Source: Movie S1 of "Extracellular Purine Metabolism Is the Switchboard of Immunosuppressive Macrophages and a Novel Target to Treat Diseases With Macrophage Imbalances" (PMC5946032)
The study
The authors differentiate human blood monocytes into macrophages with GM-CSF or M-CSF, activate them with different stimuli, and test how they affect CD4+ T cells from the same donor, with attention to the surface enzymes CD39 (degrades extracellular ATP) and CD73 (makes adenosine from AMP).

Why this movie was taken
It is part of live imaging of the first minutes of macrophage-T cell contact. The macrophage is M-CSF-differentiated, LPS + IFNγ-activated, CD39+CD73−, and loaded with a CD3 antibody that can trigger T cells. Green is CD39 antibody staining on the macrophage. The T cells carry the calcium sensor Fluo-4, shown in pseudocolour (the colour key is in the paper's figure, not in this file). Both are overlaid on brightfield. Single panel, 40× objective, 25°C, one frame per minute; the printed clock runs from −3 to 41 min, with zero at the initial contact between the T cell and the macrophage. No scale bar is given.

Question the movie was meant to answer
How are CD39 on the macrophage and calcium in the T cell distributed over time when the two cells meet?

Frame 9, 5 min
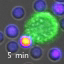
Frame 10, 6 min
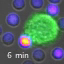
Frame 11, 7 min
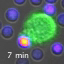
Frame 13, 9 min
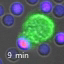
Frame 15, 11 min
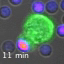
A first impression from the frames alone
The largest calcium drop coincides with a sudden change in synapse geometry. Seen: between 7 and 8 min the T cell loses its highest Fluo-4 core in one frame interval. Its signal-bearing body changes from near round to an oval flattened along the macrophage, and a macrophage lobe appears beside it at 7 min. CD39 is not enriched there yet. Inference: spreading or cupping may switch the T cell from its initial burst to a lower signalling state, or a calcium drop may permit spreading. Tilting, a focal change or cover by macrophage membrane could also lower the displayed signal. This step therefore needs an explanation other than CD39 accumulation.

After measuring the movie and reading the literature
T cell calcium drops while shape changes gradually
In one filmed pair, a T cell touching a macrophage lost about half its calcium signal within one minute, but its flattening into an oval was gradual, began before the drop and continued after it, so a single sudden switch is not shown.

What cannot be tested comes first: cause. There is one T cell in S1, one comparison in S2, one plane, one frame a minute and a non-ratiometric dye. The coupling proposed by the first reader is seen in 1 of 2 pairs.

When the S1 T cell meets the macrophage its calcium rises, stays high from 4 to 7 minutes and falls by roughly half in one frame. Colours were converted back to intensity. The core goes from 187 at 7 minutes to 81 at 8, the largest fall in the movie, and the loss is the same whichever radius is summed. The paper's separate Fluo-4 panels also dim between 5 and 10 minutes. Background and macrophage texture are steady. Four bystander cells change to 0.81-1.00, so a small part of the fall could be shared, but not a halving. A real fall in calcium is the best reading, if the colour bar is linear.

The shape change is real but not sudden. The axis ratio climbs from 1.03 at 4 minutes to 1.18 at 7, 1.25 at 8 and about 1.47 by 15. A ramp fits better than a step, and the 7-8 minute interval holds only about a fifth of it. The macrophage already points at the T cell at 5 minutes, and its lobe keeps growing until about 11-16.

Some evidence favours a link. Over 4-17 minutes, calcium and elongation are opposed (r = -0.76). But two separate trends would give the same number. After 8 minutes the relation reverses (r = +0.48), minute-to-minute changes are uncorrelated (r = 0.07), both later large falls come with almost no shape change, and the S2 cell becomes mildly oval with calcium still high. A link is therefore unproven, not excluded.

The reader was right that CD39 is not enriched when calcium falls: the interface/centre ratio is 0.99 at 8 minutes and clearly rises only at 24-33. One value of 1.10 at 6 minutes runs against this, where decoding is least reliable. CD39 already present could still act.

Figure 5C displays the dimming and the oval shape, and Figure 5E a gradual mean decline; the passages read and the supplement discuss neither the step nor the shape. The association of elongated flattening with low calcium is published for T cells on dendritic cells (PMC4549951), and fluctuating calcium in synapses is known (PMC7084896). What remains new is only the order of events in one pair. The likely explanation is an ordinary decline from the peak during gradual flattening.

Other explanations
1. Causal link (flattening lowers calcium, or falling calcium permits spreading): about 17%. For: levels opposed over 4-17 min (r = -0.76); timing overlaps; elongated-flattened T cells have lower calcium in PMC4549951. Against: shape starts before and continues after the step; uncoupled changes; 0 of 1 in S2. Not excluded.

2. Focus, tilt or geometry: about 8%. For: one plane, non-ratiometric dye; 2 of 4 bystanders also dim (0.81, 0.85). Against: the other two are 0.98 and 1.00; macrophage texture does not blur (Laplacian SD 29.9, then 31.6) and background stays 73; no bystander halves at this step.
Limit: one bystander link at 8-9 min gives 0.48. It is an 8 px jump and probably a different cell, but it was not verified.

3. Cover by macrophage membrane: about 2%. Against: a living membrane absorbs little light (established knowledge); the fall is seen at every radius.

4. Display or decoding: about 3%. Against: the paper's separate Fluo-4 panels go from orange at 5 min to crimson at 10 min. Limit: values assume a linear colour bar.

5. CD39 accumulation causes this drop: not supported in time, since the clear rise comes after 20 min. The single 1.10 at 6 min lies where the bright T cell disturbs green decoding, so a brief early rise is not strictly excluded. CD39 already present could act without enrichment.

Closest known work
NEAREST, opened: PMC4549951, mouse CD4+ T cells with dendritic cells. SAME: shape index and calcium traced in single cells; elongated-flattened cells have low calcium (294 nM, n = 50), round-flattened cells high, sustained calcium (625 nM, n = 50); in the example elongated cell calcium later declines. S1 (about 1.47, low) and S2 (1.31 or below, high) fit that ordering, 2 of 2. DIFFERS: human cells, macrophage carrying CD3 antibody; in their example calcium was triggered after flattening. It cites Quintana 2009 (Cell Calcium) on shape and T cell calcium; searched for, not found, not opened.

LEFT AS NEW: only the order in one pair (graded flattening from about 5 min, halving at 7-8 min, CD39 after 20 min).

PMC5964238 (opened): human CD4+ T cell-macrophage pairs, ratiometric calcium; transient, low and high profiles. No link of calcium steps to flattening in the passages read.

PMC4956410 (opened): calcium entry organises synaptic actin; removing it narrows the lamellipod; spreading complete at 3-7 min on coverslips.

PMC7084896 (opened): calcium oscillates more often in synapse-forming T cells. No shape link in the passages read.

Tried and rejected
- Sudden flattening at 7-8 min: rejected; a ramp fits better than a step (BIC -85.8 against -68.5).
- Brightness making the cell look round: rejected; dimming to 45% leaves ratios unchanged.
- Illumination change: background constant; bystanders 0.85, 0.98, 0.81, 1.00. The stricter linking found only two, 0.90 and 1.01.
- Focus jump: texture does not fall.
- Spliced or repeated frames: differences ordinary at the step (16.5).
- Lobe onset as a sharp event: measure too noisy before 6 min.
- Green inside the bright T cell at 4-7 min: not used, decoding fails there.
- Lagged correlation for direction: too few points, mixed signs.
- CD39 absence: accepted because the same ratio rises later in this movie.

